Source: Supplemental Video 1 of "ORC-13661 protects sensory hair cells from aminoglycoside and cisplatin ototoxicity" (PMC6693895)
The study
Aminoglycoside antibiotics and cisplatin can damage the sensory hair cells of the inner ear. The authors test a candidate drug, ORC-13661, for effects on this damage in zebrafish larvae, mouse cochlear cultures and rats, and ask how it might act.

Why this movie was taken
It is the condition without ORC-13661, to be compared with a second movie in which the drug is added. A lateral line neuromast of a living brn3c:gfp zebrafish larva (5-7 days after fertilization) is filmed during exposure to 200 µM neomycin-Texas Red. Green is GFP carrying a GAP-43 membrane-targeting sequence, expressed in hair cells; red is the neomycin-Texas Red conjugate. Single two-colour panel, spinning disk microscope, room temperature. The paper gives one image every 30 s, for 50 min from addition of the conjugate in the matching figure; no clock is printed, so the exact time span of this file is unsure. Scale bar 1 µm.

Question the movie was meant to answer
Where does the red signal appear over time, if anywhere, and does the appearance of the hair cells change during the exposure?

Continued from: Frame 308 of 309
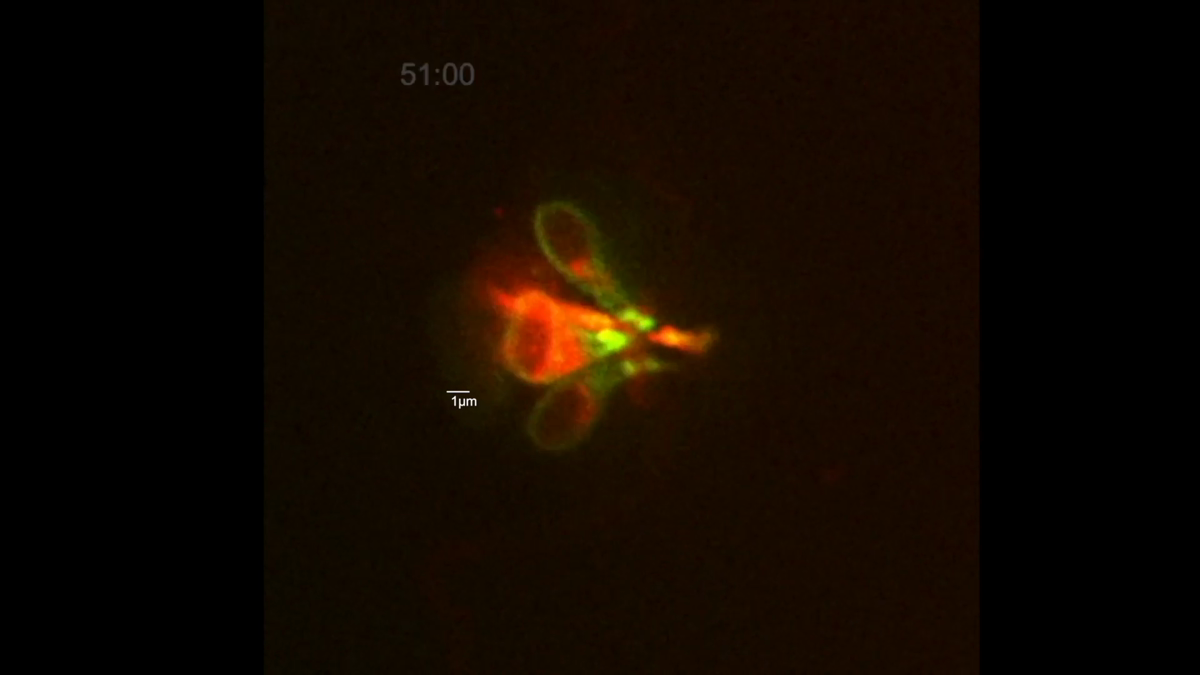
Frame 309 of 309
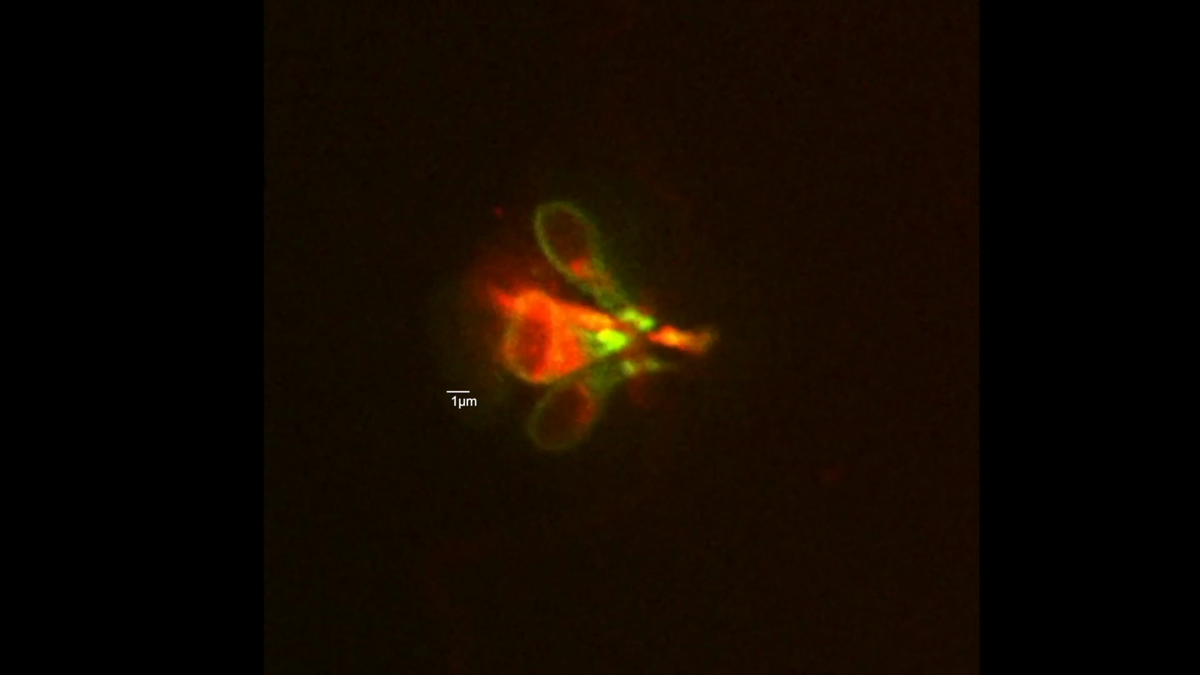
The hair cells show no change from 51:00. The clock has faded but the image appears the same, so this is probably a repeat of the last time point and cannot show whether the surviving cells have stabilised.

The movie therefore ends with one neuromast in several states. The asterisked cell is a shrunken, neomycin-dense remnant with a basal tail. Its neighbour holds a heavy cytoplasmic load around a comparatively drug-poor nuclear region, and both outer cells keep smooth membrane-GFP outlines around small supranuclear patches. The unlabelled tissue around them shows only weak haze and a few drug-rich bodies, so retention is strongly selective for hair cells. Transduction-channel entry would explain that selectivity, but the movie does not test it. Differences in channel activity, maturity or organelle capture might account for the uneven loading. With only one clear collapse, the link between rapid loading and damage remains a correlation.

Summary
Lateral line hair cells expose their bundles to the water. Known aminoglycoside entry is mainly through transduction channels there, driven by the negative membrane potential. Before exposure, at least four cells had smooth membrane-GFP outlines. Neomycin reached the bundles and outer skin by 00:30, and faint signal lay above the nuclei of the two central cells about a minute later. The asterisked cell's neighbour loaded strongly from neck toward base between 10:00 and 12:00. The asterisked cell lagged, then filled abruptly, including its nuclear region, from about 17:00 to 18:30. By 22:30 its base was shorter and about a fifth narrower, and its neck membranes had condensed. A probable apical bleb grew by 28:00 and was gone by 34:30, and drug-loaded material lay beyond its neck from 36:30. Its base contracted again from 37:00, became ragged around 45:00, and by 50:00 it was probably a collapsed, drug-dense remnant with a basal tail. The neighbour kept a drug-poorer nuclear region, although its base looked irregular from 41:30 and GFP-dense material gathered in its apical neck from about 43:30. The outer cells loaded slowly throughout and stayed smooth.

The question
The movie answers this clearly for location and partly for damage. Neomycin first marks apical and skin surfaces (frame 6), then accumulates inside hair cells, first above the nuclei (frames 12 to 75), at very different rates. Surrounding tissue keeps little. Hair cell appearance does change: the asterisked cell floods (frames 105 to 123), shrinks (138, and again by 241), probably blebs (177) and ends as a narrow remnant (308 to 309), while the outer cells keep their shape. Focus shifts make the neighbour's deformation and the release of fragments uncertain. In the companion movie with ORC-13661, filmed at the same interval for about as long, neomycin coats bundles and skin throughout, but no drug builds up inside the hair cells and they keep smooth outlines. Filming alone is therefore unlikely to explain the damage, and the drug's entry or retention appears blocked. Other work describes ORC-13661 as a permeant blocker of the transduction channel (PMC8133782), which fits blocked entry, though neither movie measures the channel. With one neuromast per condition and no death marker, this remains strong suggestion rather than proof.

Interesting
1. The asterisked cell flooded within about 90 seconds, after lagging behind its neighbour. Organelle release, faster channel entry or a membrane leak could explain this. I am confident of the event, but not its cause. Filming with lysosome and calcium reporters plus a membrane-impermeant dye, and blocking channels just beforehand, would separate these.

2. The neighbour held a heavy load yet kept its nuclear region drug-poorer and did not collapse. Capture in organelles might protect it, or it may simply be at an earlier stage, as the late GFP-dense patch in its neck hints. In other work older, historically more active hair cells are more vulnerable to neomycin (PMC6345563), so age could also differ. I am moderately sure of the difference, and unsure of protection. Organelle and cell-age markers, a nuclear label and longer z-stacks, scored for survival across many cells, would test it.

3. Drug-dense material persisted beyond the asterisked cell's apex, behind a dark gap at the end. The cell may extrude cytoplasm or its damaged bundle apically. I am fairly sure it is cell material, but not that it detached. A bundle marker, z-stacks and photobleaching across the gap would show whether it remains connected.

